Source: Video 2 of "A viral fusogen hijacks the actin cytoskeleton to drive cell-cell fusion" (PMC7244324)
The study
The authors transiently express p14, a small single-pass membrane protein of reptilian orthoreovirus with a very short ectodomain, in cultured human HEK293T cells. They use mutants, inhibitors, imaging and in vitro assays to ask how it acts in cell-cell fusion.

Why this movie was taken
It is a close-up, live confocal view of a HEK293T cell expressing wild-type p14 tagged at its C-terminus with mCherry (magenta) and a neighbouring wild-type HEK293T cell without p14-mCherry, which appears dark at the start. Part of the p14 tail is cleaved, freeing mCherry, so magenta also marks the cytoplasm of expressing cells. Green is GPI-anchored pHluorin, marking the plasma membrane. Single merged panel, no drug treatment mentioned. The printed clock runs from 00:20 to 08:20, read here as min:s (unit not printed), with about 25 distinct frames, so about 20 s apart. Scale bar 5 µm.

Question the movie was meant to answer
What happens over time to the membrane boundary between the two cells, and to the distribution of the mCherry signal?

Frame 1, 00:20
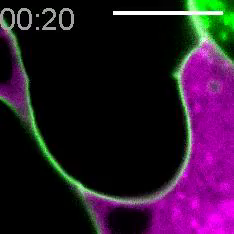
Two HEK293T cells lie pressed together, and the question is whether their cytoplasms will become one. The expressing cell makes p14, a reovirus fusogen that acts from the plasma membrane after synthesis rather than helping virus particles enter. In other work, such proteins turn infected cells into syncytia, probably aiding viral spread. With so short an ectodomain, p14 has little reach for pulling two membranes together, so what closes the gap is the puzzle. GPI-pHluorin sits in the outer leaflet and shines at neutral extracellular pH, so it outlines the cells, while cleaved mCherry diffuses through the cytosol and would report a pore by entering the neighbour.

At this point the cells are still separate. The expressing cell curves around its neighbour and is filled with mCherry, with brighter puncta that are probably p14 in internal membranes, whereas the neighbour's interior has no detectable mCherry. The pHluorin boundary between them is unbroken in this plane. It must contain two apposed plasma membranes, too close to resolve here, so the frame cannot show how tight the contact is. One small membrane projection points from the boundary toward the neighbour; whether it belongs to the fusion machinery is unknown.

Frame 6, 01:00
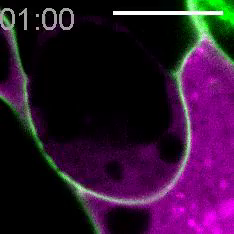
The two cells have begun to share cytosol: cleaved mCherry is crossing into the neighbour, so at least one fusion pore has opened. The neighbour's cytoplasm is faintly labelled by 00:40, more strongly toward the shared contact than on its far side, and is clearly and more evenly filled by 01:00. Round vacuole-like compartments and a large oval, probably the nucleus, stay dark. This exclusion argues for true cytosolic entry rather than out-of-focus glow; nuclear pores would admit a protein this size more slowly. The expressing cell dims by about a tenth to a sixth over the same 40 s, as expected if it is giving up cytosol.

The pHluorin boundary with the expressing cell still looks continuous, so the pore is either below resolution or outside this plane. The early gradient points to entry from the contact side. A small protein should diffuse across a cell this size within seconds, so filling over tens of seconds suggests that a narrow pore limits the flow. The larger second rise could mean pore widening, or simply opening late in the first interval.

The neighbour's newly revealed free edge carries at most a trace of pHluorin, so the boundary signal probably comes mostly from the expressing cell. On the side away from it, a pHluorin line of an adjacent process has begun to thin.

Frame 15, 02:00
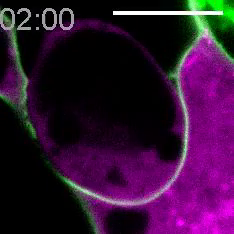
The transfer of cytosol is slowing toward a plateau: the neighbour's main cytoplasm rises until about 01:20 and then holds, while its thin rim around the oval catches up by 01:40. The expressing cell stops dimming at about the same time. Parallel levelling fits a freely exchangeable mCherry pool approaching balance, or pores that narrowed or closed. The neighbour is still dimmer than its partner, perhaps because part of the partner's signal is membrane-bound p14-mCherry, or because the connection is restricted. The expressing cell's bright puncta have not visibly crossed, as expected if they are membrane-bound and the opening is small. The main pHluorin boundary remains unbroken here, so no wide opening is visible.

On the opposite side, the pHluorin line keeps thinning through 01:20 and is nearly lost along one stretch by 01:40, exposing a neighbour edge with only a trace of pHluorin. This is probably a thin process of an adjacent cell withdrawing or leaving the plane, rather than fusion there. It also suggests little GPI-pHluorin has spread into the neighbour's membrane, although dilution could hide some.

The large oval stays nearly black, so slow nuclear entry remains plausible, but a giant vacuole is also possible.

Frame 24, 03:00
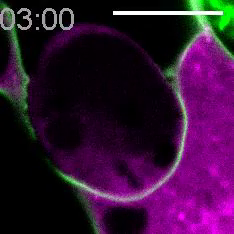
Cytosol sharing has stalled while mCherry begins to seep into the neighbour's large oval, which is probably the nucleus. The neighbour's cytosolic mCherry shows no clear rise over this minute and stays below the expressing cell's level. The pores may have narrowed or closed, but a plateau need not mean that: some of the partner's signal is probably membrane-bound p14-mCherry that cannot cross, and crowded organelles leave the neighbour less cytosol per optical section. The pHluorin boundary remains unbroken in this plane, so wide opening has still not occurred here.

Inside the oval, a weak mCherry haze appears at 02:20 and strengthens at each time point, reaching the upper part far from the cytoplasm, while small patches within it stay darker. A slow, widespread rise that lags the cytosol by more than a minute is what passive entry through nuclear pores predicts, with the dark patches as possible nucleoli. In other work the cleaved p14 tail is found in both cytosol and nucleus [PMC2646142]. The stronger haze in the oval's lower part is probably cytoplasm overlapping the nucleus, because the neighbour's profile also shrinks slightly and a small dark compartment changes from a triangle to a slit.

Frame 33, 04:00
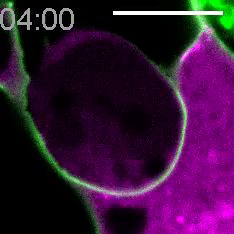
The two plasma membranes now appear to share an outer leaflet: faint GPI-pHluorin creeps along the neighbour's free upper edge, starting at the contact margin. It is just detectable next to the margin at 03:20 and by 04:00 forms a thin line reaching 2–3 µm along the edge, fading with distance. That gradient suggests lateral spread from the expressing cell, although a thin overlapping fold of its membrane at the margin could contribute. The pHluorin boundary remains unbroken in this plane, so the path is either a small pore or an opening elsewhere. Cytosol mixing came minutes earlier, perhaps because a narrow pore slows flow of a membrane-anchored protein, or because dilution hid its arrival.

The neighbour's cytosolic mCherry does not rise further, but the oval keeps filling steadily and almost uniformly, while several rounded patches within it stay dark. This continued rise strengthens the reading of a nucleus with nucleoli, though some dark bodies could be vacuoles. The neighbour's profile also shrinks from top and bottom, so a shifted section may add to the change.

On the side away from the expressing cell, pHluorin returns as a continuous line by 03:40 and strengthens by 04:00. An adjacent process has probably re-extended or re-entered the plane. mCherry also brightens at the expressing cell's free upper edge, perhaps from membrane-bound p14.

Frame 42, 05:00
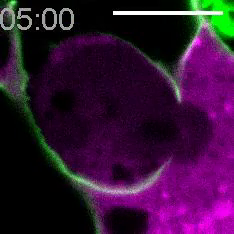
The cells now merge on a micrometre scale, and the boundary shows where just beforehand. At 04:20 one stretch of the pHluorin boundary thins and loses about a third of its signal while the stretches on either side stay bright; by 04:40 that same stretch has opened by roughly 2 µm, and it widens slightly by 05:00. The local thinning could reflect many unresolved pores, vesicles removing membrane, or stretching of the sheet, so the contact probably weakened over a patch before it gave way. An opening spreading in from another plane could look similar.

The neighbour's large oval bulges through, reaching about 1.5 µm into the expressing cell. Its smooth edge holds less mCherry than the surrounding cytosol and carries no visible pHluorin, and a dark internal body shifts toward the opening. This favours a nucleus herniating within its envelope, with nucleoli inside, over a plasma-membrane bleb. The nucleus probably plugs the gap, explaining why the neighbour's cytosol brightens only modestly. Pressure in the neighbour or pulling by its partner could drive it.

The pHluorin line on the neighbour's upper free edge strengthens and reaches over the top of the cell by 05:00, supporting continued spread through joined plasma membrane.

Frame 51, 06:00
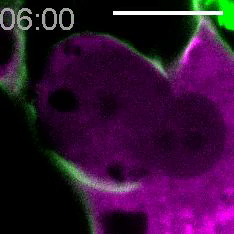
The fused cells are opening into one compartment: the gap in the pHluorin boundary roughly doubles to about 5 µm, receding steadily from both lips rather than in one jump. The upper lip has nearly reached the notch where the cells' free edges meet, so the contact is being removed almost to its margin there, while a lower stretch persists. Membrane tension and cortical pulling could draw the lips back, with their membrane probably flowing into the shared surface, since pHluorin along the neighbour's upper edge brightens over the same minute. Vesiculation is possible: the lower lip is ragged at 05:20, but I see no clear pHluorin vesicles.

The herniated body swells from about 3 to 4 µm across as its front advances steadily, with no early burst, and a dark internal body now lies inside it, supporting a nucleus sliding through with its nucleoli. The sharp black body staying behind is more likely a vacuole, so not all the dark patches are nucleoli.

Mixing has resumed: the neighbour's cytosolic mCherry rises while the expressing cell's arm beside the notch dims slightly. The neighbour stays below its partner, probably because the large body still obstructs exchange. On the far side, the pHluorin line of the adjacent process thins again from 05:20.

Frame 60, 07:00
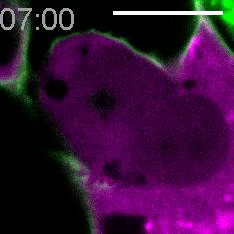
The cells are now close to a single syncytium in this plane, as the last stretch of pHluorin contact is being dismantled. Its free lip recedes by about 1 µm until 06:40, then by 07:00 the remainder breaks into a ragged piece at the outer margin and a separate patch. A second opening near the margin, vesiculation or folding of slack membrane could each produce this, so vesiculation is now more plausible than at 06:00.

pHluorin also extends along the neighbour's upper edge to its far shoulder, supporting lateral spread of the GPI-anchored reporter through continuous outer leaflet. A round dark compartment inside the neighbour acquires a faint pHluorin rim between 06:40 and 07:00, so its membrane may derive from, or connect to, this labelled surface. The neighbour's lower free edge pulls inward and the adjacent process thins away, consistent with tension reshaping the joined cells.

The herniated body, probably the nucleus, widens only slightly and still bulges into the partner, while its mCherry keeps rising as slow nuclear entry predicts. Cytosolic mCherry rises around it, clearest in the neighbour's far upper pocket, and is approaching the level in the partner's adjacent arm. A dark compartment appears beside the notch; whether it crossed or entered focus is unclear.

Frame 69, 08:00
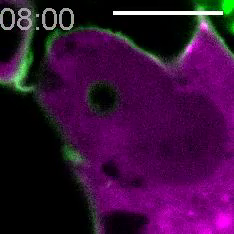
The two cells now form essentially one syncytium in this plane: the isolated patch of pHluorin contact fades through 07:40 to a faint wisp, leaving a compact remnant at the outer margin. Lateral flow into the surface, vesiculation or movement out of plane could remove it. pHluorin now wraps the neighbour's far shoulder and faintly lines its lower free edge, further evidence that the outer leaflets are continuous.

The round compartment in the neighbour sharpens, enlarges from about 1.0 to 1.3 µm, and its pHluorin rim brightens about threefold. A membrane lined with GPI-pHluorin around a non-acidic lumen suggests a plasma-membrane invagination, perhaps still open outside, or a recently internalized vacuole; focus change may contribute to its apparent growth and brightening. Meanwhile the black vacuole near the far shoulder shrinks and is lost at the cell edge by 08:00. It may have discharged outside or simply left the plane.

The probable nucleus barely moves and still occupies the junction, its mCherry rising slightly. The neighbour's brightest cytosol is now within roughly a tenth to a fifth of the partner's arm beside the notch, whereas the partner's deeper cytoplasm remains brighter. Soluble mCherry is therefore probably close to mixed, with membrane-bound p14 likely explaining part of the remaining difference.

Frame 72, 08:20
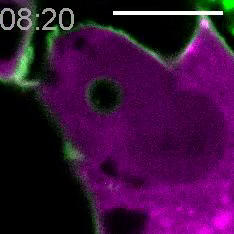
The fused pair is now settling into a shared outline rather than merging further. pHluorin runs as a crisp, rounded line through the notch where the two free edges met, as expected if continuous membrane is relaxing under tension. The isolated contact patch is down to a few faint specks, while the compact remnant at the outer margin persists.

The pHluorin-rimmed compartment grows by another tenth or so and sharpens. Continued swelling of an invagination or vacuole would fit, but so would a small focus shift, since the dark compartment beside the notch disappears at the same time. The probable nucleus stays in the junction, and cytosolic mCherry remains only slightly brighter in the expressing cell's adjacent arm, more so deeper inside it.

Across the movie, cytosol mixed by 01:00, pHluorin began spreading onto the neighbour's free edge by 03:20–04:00, and the boundary opened only at 04:40. Pore formation and pore expansion therefore look like separate steps, though an early opening outside this plane remains possible. In other work a cleaved, soluble p14 tail fragment promotes syncytium growth after stable pores have formed [PMC2646142]. What drives expansion here, that tail, cortical actin or membrane tension, cannot be read from these frames.

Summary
P14, a reovirus fusogen, acts at the surface of the expressing HEK293T cell to join it to its neighbour. Cleaved mCherry reports cytosolic continuity and GPI-pHluorin reports plasma membrane. At 00:20 the neighbour has no detectable mCherry. Its cytoplasm is faintly labelled by 00:40 and clearly filled by 01:00, while the expressing cell dims, so at least one fusion pore has opened. Cytosolic filling levels off by 01:20–01:40 below the partner's level, and mCherry then seeps slowly into the neighbour's large oval, probably its nucleus. From about 03:20 faint pHluorin spreads from the contact margin along the neighbour's free edge, although the boundary stays unbroken in this plane. At 04:20 one stretch of boundary thins and loses about a third of its signal; by 04:40 that stretch has opened by about 2 µm. The probable nucleus bulges through as the gap reaches about 5 µm by 06:00. By 07:00 the remaining contact is fragmented, and by 08:20 a rounded, continuous outline joins the cells, with only remnants of contact left. The force driving expansion is not visible.

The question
The movie answers this clearly for the imaged plane. mCherry enters the neighbour by 00:40–01:00 and plateaus by 01:20–01:40, while the boundary still looks intact. pHluorin begins to reach the neighbour's free edge by 03:20–04:00. The boundary thins locally at 04:20, opens by 04:40, widens through 05:00 and 06:00, and is almost gone by 07:00–08:20. mCherry then rises again on the neighbour's side, ending slightly below the partner's adjacent arm and further below its deeper cytoplasm. The sequence fits early pore formation followed minutes later by pore expansion. In other work a soluble p14 tail fragment promotes syncytium growth after stable pores form [PMC2646142]. The answer is partial on mechanism: one optical section cannot exclude an earlier wide opening elsewhere, the initial pore is never resolved, and what drives expansion, or removes the contact membrane, cannot be read from these frames.

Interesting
1. The probable nucleus herniates through the opening (from 04:40) and stays there. Its slow, steady mCherry filling from 02:20 and its dark inner bodies support a nucleus. It could obstruct mixing, or help push the gap wider. I am fairly sure it is a nucleus and unsure of its role. Test: label DNA and nuclear envelope, image volumes, and repeat with enucleated neighbours.

2. A round compartment in the neighbour gains a faint pHluorin rim at 06:40–07:00, which brightens as the body enlarges to about 1.4 µm by 08:20. It could be an open invagination or an internalized vacuole taking up surplus membrane. The rim is clear; its origin is uncertain. Test: use a membrane-impermeant fluid dye, an external acid pulse to quench surface-connected pHluorin, and volume imaging.

3. Cytosol mixes by 01:00, but pHluorin is clear on the neighbour's free edge only by 03:20–04:00, still before the boundary visibly opens. The early pore may restrict lipid-anchored protein flow, though dilution could hide earlier spread and a membrane fold could mimic some of it. Confidence is moderate for the order, low for the cause. Test: photoactivate an outer-leaflet marker and cytosolic protein together, and measure both transfers in three dimensions.

4. The boundary dims at 04:20 exactly where it opens 20 s later. Unresolved pores, vesiculation or stretching could each weaken it. The dimming is clear, the cause is not. Test: fast super-resolution imaging of both membranes, labelled separately.

